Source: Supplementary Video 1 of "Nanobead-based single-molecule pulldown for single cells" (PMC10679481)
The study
The authors develop a pulldown assay for single cells. A cell is trapped in a microwell and lysed in place, and antibody-coated magnetic nanobeads (70–130 nm), held at the glass bottom by a magnet, are meant to capture a chosen protein for fluorescence microscopy.

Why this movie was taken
It belongs to the first single-cell test of the assay, using GFP because it can be seen without immunostaining. A trypsinised HEK293T cell expressing GFP was trapped in a microwell 30 µm in diameter and 70 µm deep, nanobeads coated with anti-GFP (through a biotinylated secondary antibody) were added, then lysis buffer (1% NP-40). Green is GFP fluorescence; the nanobeads have no colour of their own here. Single panel, one microwell seen from above, apparently filling most of the field. The related figure used a TIRF microscope; the microscope for the movie is not stated separately. No clock or scale bar is printed and the frame interval is not given; the file has about 30 distinct images, many repeated.

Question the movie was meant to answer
What happens to the GFP signal at the imaged plane of the microwell around cell lysis, where, and in what form?

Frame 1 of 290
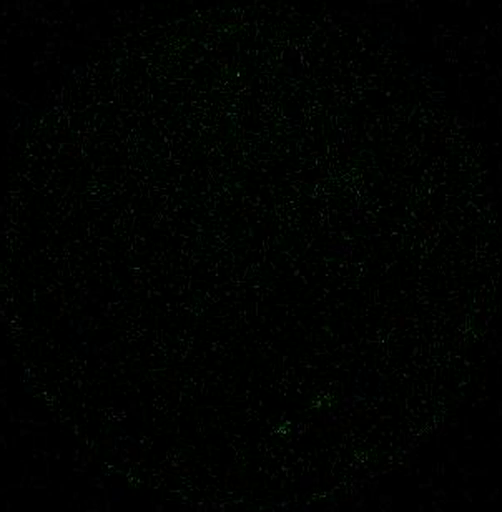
A HEK293T cell rounded up by trypsin, typically about 15 µm across, sits in a well twice that wide, above a glass floor where a magnet holds nanobeads carrying anti-GFP. In such cells GFP is usually a soluble 27-kDa protein that spreads through cytosol and nucleus, confined by the plasma membrane and out of the antibodies' reach. NP-40 dissolves that membrane by drawing its lipids into micelles. Freed GFP should then diffuse across a well this size in seconds to tens of seconds, diluting roughly 25-fold if it stays inside, and either bind the beads or escape through the open top. The experiment asks whether it reaches the floor, and whether it remains a diffuse pool or gathers in discrete places.

For now, almost no GFP is detectable at the imaged plane. Only strong brightening reveals a faint glow bounded by the well, with a few slightly brighter patches near one edge; the fine speckle is mostly noise and compression, so it cannot be read as single molecules on beads. No rounded, cell-sized GFP body appears. The simplest reading is that the cell is still intact and lies above this plane, especially if TIRF is used, which lights only the first hundred or so nanometres above the glass. The patches could be leaked GFP, debris or autofluorescence.

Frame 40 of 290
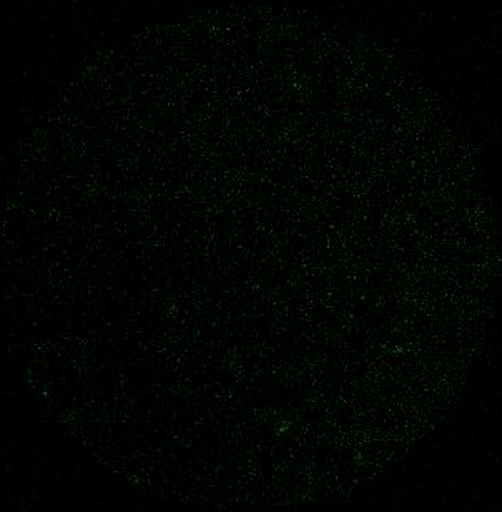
GFP is probably starting to reach the imaged plane, most simply because NP-40 has begun to open the plasma membrane and soluble GFP is leaking out ahead of full lysis. The diffuse glow inside the well hardly changes at first, then rises over the last two distinct images, strongest along one side, while the space outside the well stays dark. The signal is still very weak.

The lopsidedness is informative. Free GFP should even out across 30 µm within a few seconds, so a lasting gradient would need a cell still leaking near that side, or images taken close together in time. Stray light from an intact cell shifting closer to the plane could look similar, if the illumination is not TIRF.

Of the small patches near the edge, one has faded away while its neighbour has stayed in place, so that one is probably attached to the glass or a bead cluster. On the brighter side, one new small spot becomes just visible in the latest image. It could be the first captured GFP, but a single image cannot show that it is held.

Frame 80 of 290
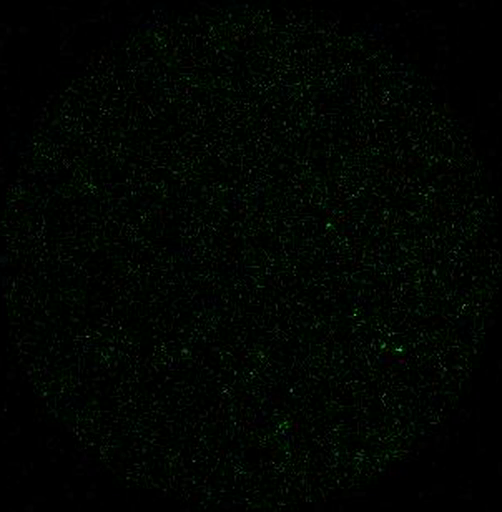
GFP may now be starting to collect at fixed sites on the floor, as expected if the first leaked molecules meet anti-GFP beads. The small spot that had just become visible strengthens and then holds its place through every later image, and a fainter companion joins it about a micron away. Another spot nearer the well's centre recurs at one position over the last three, and the older patch near the edge also stays put. Free GFP would cross a micron in milliseconds, so these sources must be held. Most look less than half a micron across, close to what a light microscope can resolve, so single beads, small bead clusters and cell fragments all remain possible; compression also alters their apparent size.

Meanwhile the diffuse glow evens out as the dimmer side fills in, with only a slight overall rise. That fits a small dissolved pool mixing across the well, but stray light from GFP above the plane could also do it. There is no surge, so most of the cell's GFP has probably not reached the floor.

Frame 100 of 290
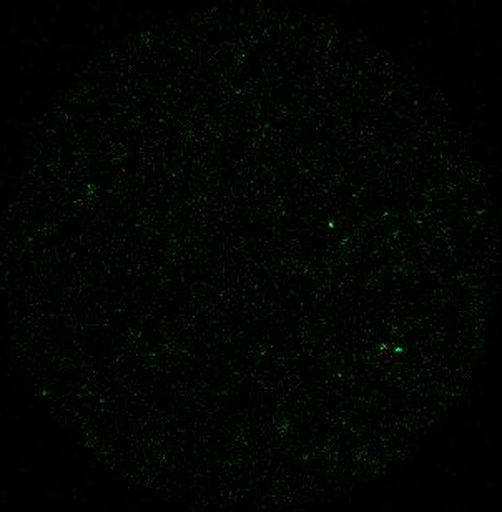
The floor still receives very little GFP, but what it holds seems to be building up at fixed sites. The spot nearer the well's centre, faint at the last note, now stands out without brightening the image. The strongest spot, toward the edge, has also gained and keeps a weaker companion about a micron away, while the older patch hardly changes. The diffuse glow stays nearly level. Because the spots rise against a steady background, local retention of GFP explains them better than stray light from above, which should lift the whole well. Antibody capture would do this, since bound GFP leaves slowly and accumulates even from a dilute pool.

These bright spots are not alone: at least ten sites, most of them very faint, recur at the same positions in the last three images. Several small sites lighting up together suits beads lying on the floor better than two or three settled cell fragments, although sticking to bare glass would also give scattered sites. Full lysis is still not evident, as no flood of GFP has reached this plane.

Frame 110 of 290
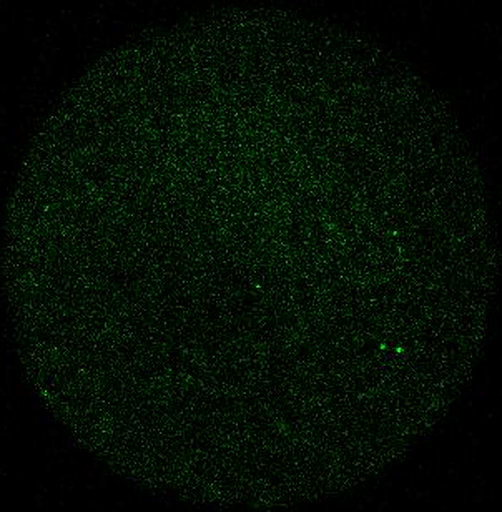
The cell is probably now releasing GFP in earnest. Within one distinct image, the diffuse glow roughly triples across the whole well while the space outside stays dark, the clearest step so far. The glow is strongest in a broad zone on one side of the centre, larger than any spot and without a cell-like edge. That fits GFP spreading from a cell whose membrane NP-40 is opening above that side, before mixing evens it out. Out-of-focus light from a cell sinking or swelling could look the same if illumination is not TIRF.

Local retention continues at the pair toward the edge: the weaker member brightens and comes closer to its neighbour, which stays about level. Two further small spots appear, one near the centre, possibly new capture sites, though they need to persist.

The spot nearer the centre that had been building up dips in this image. Loss or blinking of a few GFPs, or a carrier moving slightly off the plane, could do that, and one image does not show that accumulation there has ended.

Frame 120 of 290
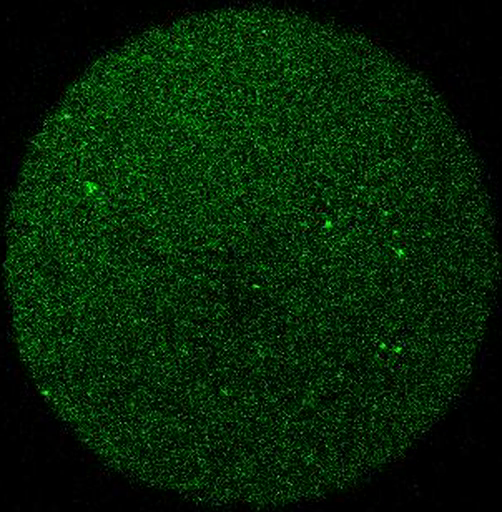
The cell now appears to be emptying its GFP into the well: the diffuse glow more than doubles in one distinct image, a larger step than the previous one, and stops sharply at the wall. The pool is not yet mixed. The bright zone beside the centre has spread out to the rim on that side, where the glow is nearly twice that of the opposite side. A dissolved protein should level such a slope within seconds, so GFP is probably still pouring out above that side, or the images are closely spaced. An uneven illumination field could add to it, but would not explain why the slope appears with the surge.

Discrete sites multiply too. Near the wall across from the older pair, an irregular patch about a micron wide lights up where only a faint source lay before, and several small spots emerge or strengthen, including the one that had dipped. The near-centre spot persists. This fits antibody capture from a richer pool, though the patch could be a settled cell fragment. The older pair hardly brightens with the pool, so those sites may be saturated or bind slowly. At about half a micron or less, the spots could be single beads or small clusters.

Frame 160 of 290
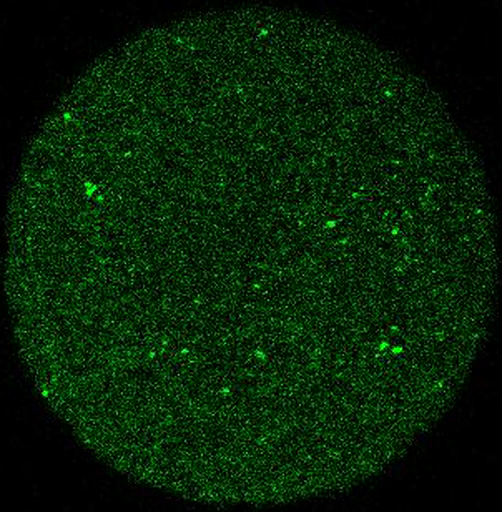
Released GFP is now passing from a dissolved pool to a bound population on the floor. The diffuse glow first rises a little further and the steep slope across the well eases, as mixing should do, and then it declines everywhere by roughly a tenth. Sites seen repeatedly at one position rise from about fifteen to more than thirty, so they are retained GFP rather than drifting debris. Antibody capture explains this well: GFP bound to anti-GFP beads should remain as the free pool drains, most simply by diffusing up and out of the open well. Bleaching may add to the fade, but alone it should dim the fixed spots too.

While the pool is at its peak, a dim gap 2–3 µm wide lies near the well's centre, shifts and breaks up, and then is gone. Something poor in GFP probably touched the floor there and displaced the solution. A detergent-resistant remnant of the cell is one guess, since NP-40 leaves nuclei largely intact in other cells (PMC8069826); a bubble or bead clump is another.

Sites now lie across much of the floor, though nonspecific sticking to glass is not excluded. The irregular patch gains a distinct companion. One earlier spot disappears, so retention is not permanent everywhere. The older pair has brightened after all, so slow binding fits it better than saturation.

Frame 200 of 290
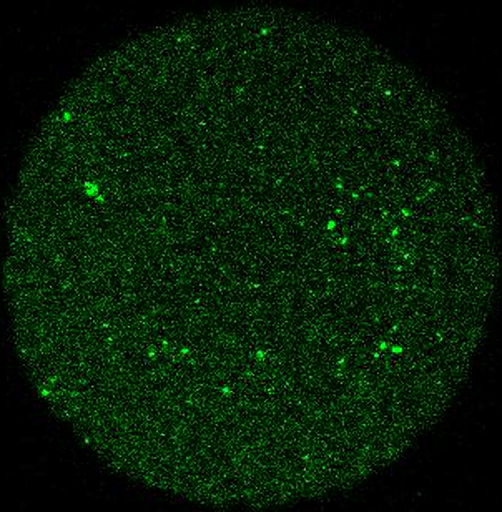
Bead-bound GFP is outlasting the dissolved pool. The diffuse glow keeps falling slowly across the whole well, by about a tenth again, while most fixed sites hold their light and several gain it. The irregular patch near the wall fills in and keeps its companion, and across the well one bright spot and its neighbour strengthen while another site appears beside them. Binding therefore probably continues from the thinning pool, faster than unbinding and bleaching remove signal at those sites. Bleaching alone could dim the glow, but not brighten these spots.

Capture is not permanent or uniform. The near-centre spot dims by about a third without vanishing, and a few others, including one beside the irregular patch, show in only one distinct image, as brief contacts or passing particles would. Sites crowd into a zone roughly 7 µm across at about twice the density of the rest of the floor, which still carries most of them. The magnet may have gathered beads unevenly, or cell remnants may have settled there. Without a bead-free control, sticking to glass remains possible.

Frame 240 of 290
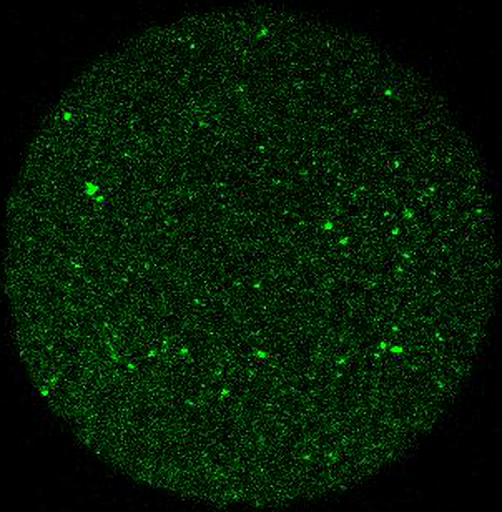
The floor keeps its captured GFP while the dissolved pool goes on draining, with no sign of further release from the cell. The diffuse glow falls by about another tenth across the well, nearly the same pace as before. More than half of the peak glow is still present, so free GFP is not yet scarce, unless part of that glow is now GFP bound too finely to resolve. Escape, bleaching or both could drive the fall. Meanwhile the irregular patch with its companion and the other strong sites hold their places and most of their light, as antibody-bound GFP should; the weaker member of the older pair dips in the latest image.

Weaker sites still turn over. One near the well's centre, faint before, now shows in every image, so some net binding may continue. Others show in a single image, including short streaks that would fit loosely tethered or passing particles, though those seen only in the latest image still need to persist. In the crowded zone some weak members vanish while others appear, with no clear net loss beyond the image-to-image scatter. The vanishing ones probably held only a few GFPs that unbound, blinked or bleached, or their carriers left the imaged plane.

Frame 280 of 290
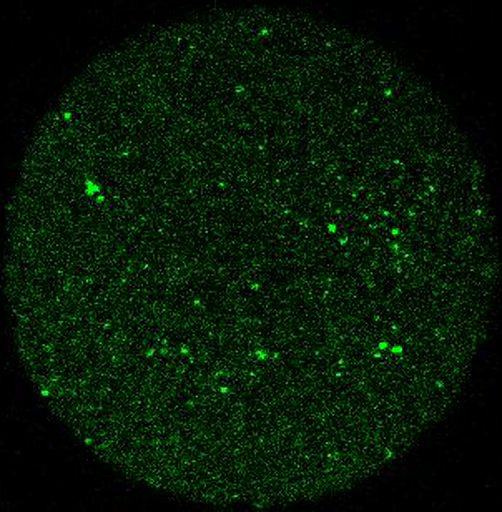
The well is holding its captured GFP while the dissolved pool declines more slowly than before: the diffuse glow drops by only about six per cent, and nothing suggests another burst from the cell. A good half of the peak glow remains, so free GFP may still be available to bind. The slowing could mean a weaker outward gradient, less bleaching, or a floor of light that does not drain. The irregular patch with its companion and the two small sites near the well's centre recur in every image, as retained GFP should.

The weaker member of the older pair recovers from its dip to the level it held earlier. Regaining old brightness is better read as rebinding, blinking or a carrier tilting back toward the glass than as new net capture. One bright site by the crowded zone shifts by roughly a quarter of a micron and then stays there, while its neighbour remains in place. That suggests a bead or small cluster rocking on a loose attachment, so even strong sites are not all rigidly fixed.

Turnover persists among dim sites: a spot near the streaks in the last note is gone by the next image, fitting a brief visitor. Net capture looks close to a plateau, but antibody specificity remains untested here.

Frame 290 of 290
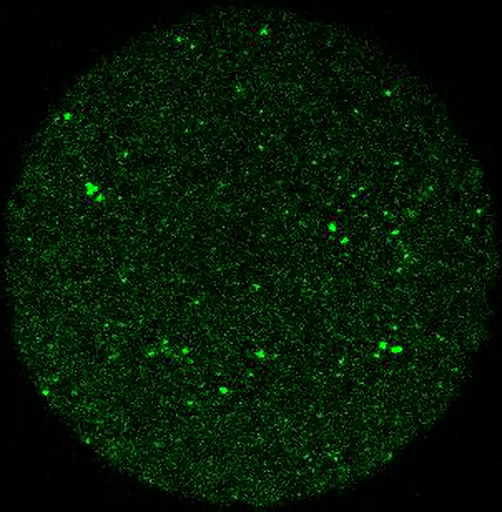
The well ends the movie with captured GFP on its floor beneath a dissolved pool that has thinned but not emptied: the diffuse glow slips slightly further and still keeps more than half of its peak, with no new release. The irregular patch with its companion, the older pair and several rim sites persist, as slowly dissociating antibody-bound GFP should. The strong sites otherwise change no more than their usual flicker, so no further capture can be claimed in this last step. Some weak spots, including members of the crowded zone, drop out and a few others appear; one final image cannot separate unbinding or new binding from blinking.

Overall, GFP arrives as a well-wide pool and part of it remains as discrete, unevenly spread sites, while much of the glow outlasts the movie. That supports pulldown from one cell, but not its efficiency: losses by escape and bleaching are not separated, the remaining glow may be free or finely bound GFP, and specificity needs beads lacking anti-GFP.

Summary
A rounded HEK293T cell holds soluble GFP behind its plasma membrane, out of reach of the anti-GFP beads. NP-40 dissolves the membrane, freeing GFP to diffuse to the floor, bind or escape through the open top. No clock or frame interval is given, so times are frame numbers. At frame 1 almost no GFP reached the imaged plane. A weak glow rose around frames 30–60, and by frames 80–100 at least ten small, mostly faint sites held GFP, probably from an early leak. Between frames 100 and 120 the glow surged about sevenfold, starting beside the centre and still nearly twice as bright on one side at frame 120, most simply because the cell was emptying there. It peaked at frames 130–140 as the pool mixed, while a GFP-poor gap 2–3 µm wide briefly lay near the centre. The glow then declined, probably through escape, bleaching or both, but more than half of the surge remained at frame 290. Sites seen repeatedly rose from about fifteen (frames 120–140) to more than thirty (140–160) and about forty to fifty (220–280). Strong ones lasted to the end, while many weak ones came and went. Retention on beads explains this best.

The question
The movie answers partly. It clearly shows what GFP does at this plane: it is almost absent at first (frame 1), arrives as a diffuse, at first lopsided pool filling the well to its wall (frames 110–120), and then collects at discrete, unevenly spread sites beneath a glow that fades only partly (frames 160–290; compare 120, 240 and 290). Some sites precede the surge (frame 100). The movie does not show lysis directly, since no cell outline is visible, so its timing is inferred from the surge. Nor does it show that the sites are beads, that binding needs anti-GFP, how much of the late glow is free GFP, or what fraction of the cell's GFP was captured.

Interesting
1. GFP seems to reach the floor in two stages, a weak rise that levels off before the surge. The membrane may become leaky before it collapses; gradual lysis over about 12 s has been reported for HeLa cells in microwells (PMC3279217). Confidence is low, because stray light from the cell could contribute. Imaging the cell's own plane with a membrane dye and a larger cytosolic marker would test this: small pores should release GFP first.

2. Some sites brighten while the pool falls, including the irregular patch and the neighbour of the bright site by the crowded zone between frames 160 and 200, and more sites become visible. Capture may be slow, or GFP may rebind. The brightening is clear, its cause moderately likely at best, since a bead settling closer to the glass would look similar and weak sites are easier to see against a dimmer pool. Bleaching chosen sites and watching recovery, with beads tracked in another colour, would separate these.

3. Strong sites persist while weak ones flicker, and one bright site shifts slightly. Bead clumps carrying many antibodies may retain GFP better than single beads. This is speculative. Labelled beads, step-counting of GFP, and control beads lacking anti-GFP would test clustering and specificity.

